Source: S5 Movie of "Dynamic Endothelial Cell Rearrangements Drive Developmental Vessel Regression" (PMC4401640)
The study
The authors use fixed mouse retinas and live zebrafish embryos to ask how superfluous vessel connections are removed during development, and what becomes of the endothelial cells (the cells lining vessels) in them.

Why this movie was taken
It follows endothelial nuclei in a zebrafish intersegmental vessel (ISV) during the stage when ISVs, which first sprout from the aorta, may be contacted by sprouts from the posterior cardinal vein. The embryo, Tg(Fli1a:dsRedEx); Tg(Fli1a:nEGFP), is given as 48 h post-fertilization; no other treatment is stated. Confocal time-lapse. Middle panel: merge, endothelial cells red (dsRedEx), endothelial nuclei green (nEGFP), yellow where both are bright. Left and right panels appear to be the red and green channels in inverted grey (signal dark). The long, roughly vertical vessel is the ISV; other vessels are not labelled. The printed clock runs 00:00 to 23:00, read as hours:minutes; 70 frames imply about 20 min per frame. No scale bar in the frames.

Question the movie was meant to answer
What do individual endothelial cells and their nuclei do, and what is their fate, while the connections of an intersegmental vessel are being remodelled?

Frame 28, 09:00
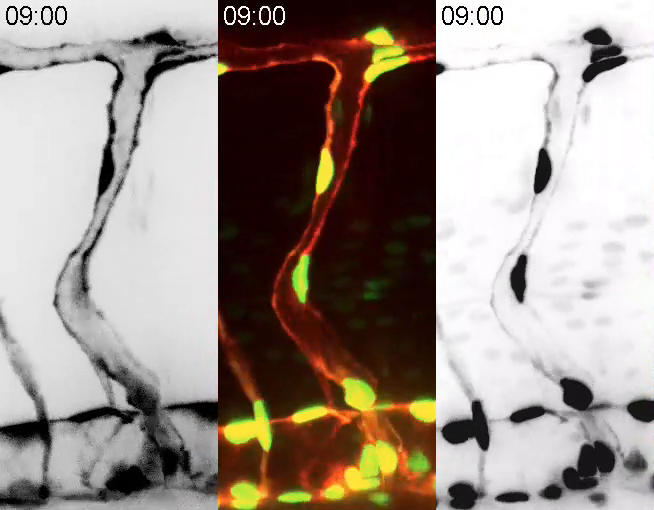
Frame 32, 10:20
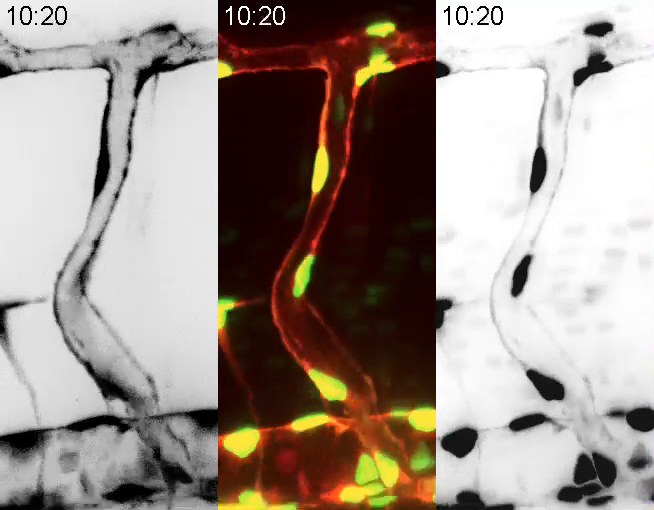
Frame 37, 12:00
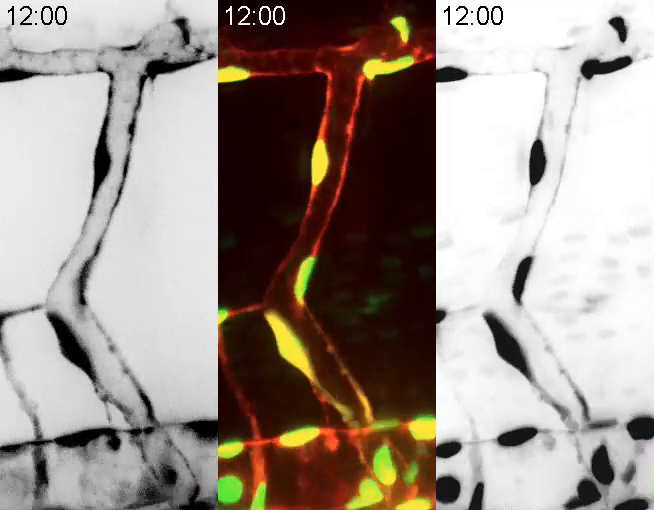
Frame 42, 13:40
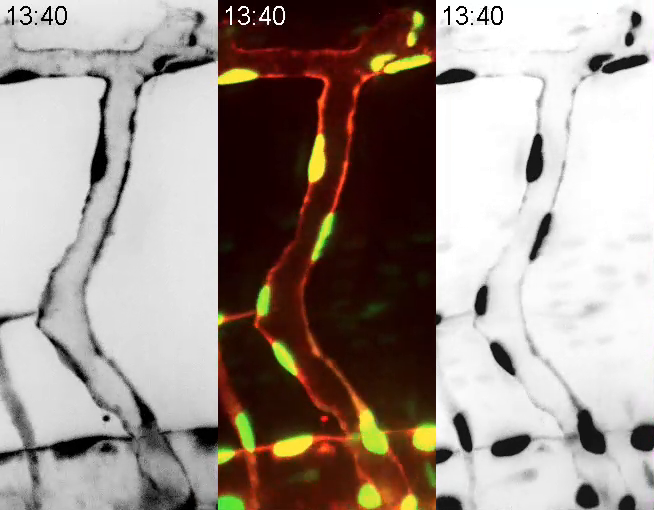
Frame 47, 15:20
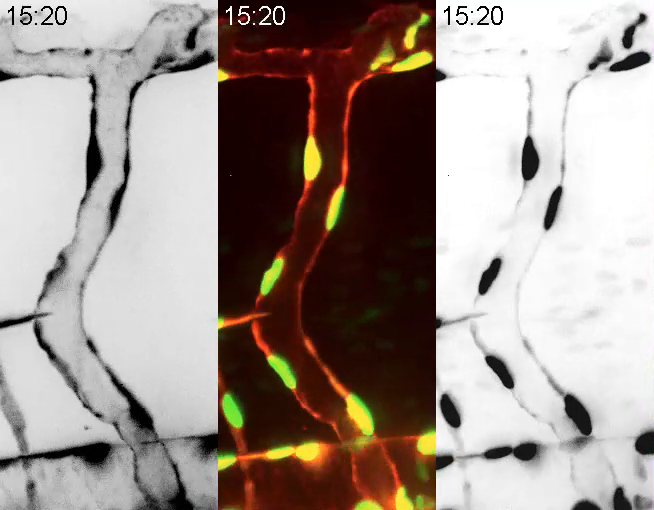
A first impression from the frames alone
A dsRedEx-positive, nEGFP-poor clump lies beneath the foot's insertion around the moment of severing. Seen: around 11:40-13:40 an irregular dsRedEx-positive clump sits under the aortic roof below the thinning thread, and is no longer evident by 14:20. The notes describe only the dot above the roof. Inference: the broken foot may leave material on both sides, with one piece retracting into the aortic wall or lumen and the other left as the dot. It could instead be a leftover of the roof cell that probably divided about 11:00, or a cell on the aorta's far wall.

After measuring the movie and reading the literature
Aortic clump predates the vessel's break
In the one vessel filmed, a small red clump under the roof of the aorta was already there at least 80 minutes before the vessel let go, so it is not simply debris of the break; it is more likely, but not proven, to be a protruding edge of the neighbouring aortic wall cell.

What cannot be settled comes first. To name the cell that owns this clump one needs single-cell labelling, and to place it in the lumen one needs depth; the movie has neither. Everything below rests on one clump at one break.

When an intersegmental vessel (ISV) becomes a vein it gives up its connection to the aorta. The first reader noticed a red, nucleus-free clump under the aortic roof near that moment and suggested it might be left by the broken foot. The clump is real: a search for compact, green-poor red objects finds it in 10 of 10 frames from 11:00 to 14:00 and not in the next two. Its green signal is far below the neighbouring nucleus.

The debris reading fails on time. The thread is continuous at 12:20 and has become a dot by 12:40. The rounded clump is present in all five frames before that, and its signal falls across the break rather than rising. Prongs under the roof are seen from about 08:40, although a smeared frame at 11:00 prevents me from proving that they are the same object.

My preferred owner is the roof cell beside the foot (about 60%). Its tip is forked earlier; in frames 28-33 the under-roof signal holds a steadier distance from its nucleus than from the thread, and they shift left together while the thread stays. The clump is gone at 14:20, just before this cell divides at 14:40-15:20. The cell dividing at 11:00 is a different one further left.

Several results go against this. In frames 34-38 the clump tracks the thread more tightly than the nucleus. It looks ring-like at 36 and 39. Only one of two roof-cell divisions had a clump before it, and published zebrafish tip cells hardly change their filopodia at mitosis. In S4 an ISV cell's toe hangs below the roof before release, and PMC4401649 describes an anchoring ring. The ISV foot therefore keeps about 25%; S4's toe, however, left nothing comparable behind.

The clump can be seen, unmarked, in the paper's Fig 4C at 12:40, where the arrow points to the dot; the passages read do not mention it. Verdict: observation confirmed, debris interpretation not supported, owner and function untested, interest low.

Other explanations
ISV cell's own foot, anchored in the aortic wall (about 25%). FOR: steady 5.4 px from the thread in frames 34-38; ring-like look at 36 and 39; S4 mosaic labelling shows a toe below the roof continuous with the thread (contrast mostly 40-124, frames 17-32); PMC4401649 describes such an anchoring ring. AGAINST: in S4 it falls to 22 at frame 38 and nothing like it is visible once the foot is free at 39, whereas here it persists in frames 39-43; in frames 28-33 the material was 12-16 px from the thread.
Debris of the break (about 6%), the first reader's idea. FOR: close to the dot; persists after it. AGAINST: present in 5 of 5 frames before the break; signal falls rather than jumps across it (52.4 to 24.7). A part of the foot pre-existing in the wall and then cut off is counted under the foot rival; a small addition at the break cannot be excluded.
Leftover of the 11:00 division (about 2%): wrong cell, about 75 px away.
Adherent or passing blood cell (about 3%): nEGFP-poor and present in 10 consecutive frames; green smears at 34 and 42 are brief.
Edge of another cell on the near or far aortic wall, seen by projection (about 4%): not testable without z.

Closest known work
Nearest: PMC4401649 (opened). Same ISV-to-vein conversion; the last ISV cell is anchored in the dorsal aorta by a ring-like junction that shrinks to a spot before detaching. What differs: the clump here is cytoplasmic label and persists after the break. What is left as new is only this single unlabelled persistence.
PMC3795766 (opened): eye-vessel attachment ring constricts to a point; endothelial death also reported.
PMC4610218 (opened): endothelial cells round up at mitosis, but tip-cell filopodia hardly change, which is partly against my reading of the loss.
PMC7603353 (opened): apical blebbing under flow, chiefly with Marcksl1 overexpression; similar in shape only.
PMC6294260 (opened): flow-driven ISV transformation; no clump in passages read.

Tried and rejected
My earlier statement that the clump holds a steadier distance to the nucleus than to the thread throughout was too strong: the a check thread detector had locked onto the vein, and the repeat with a restricted window favours the nucleus in frames 28-33 but the thread in 34-38. Thread picks in frames 39-43 have almost no contrast and are not used. Threshold area in fixed control windows was noisy (up to 301 px). The column-time map mixes in cell bodies and crossing vessels. S4 roof detection failed in frames 15, 31, 33 and 35. S1-S3 not opened: fixed retina or a sprouting tip cell.

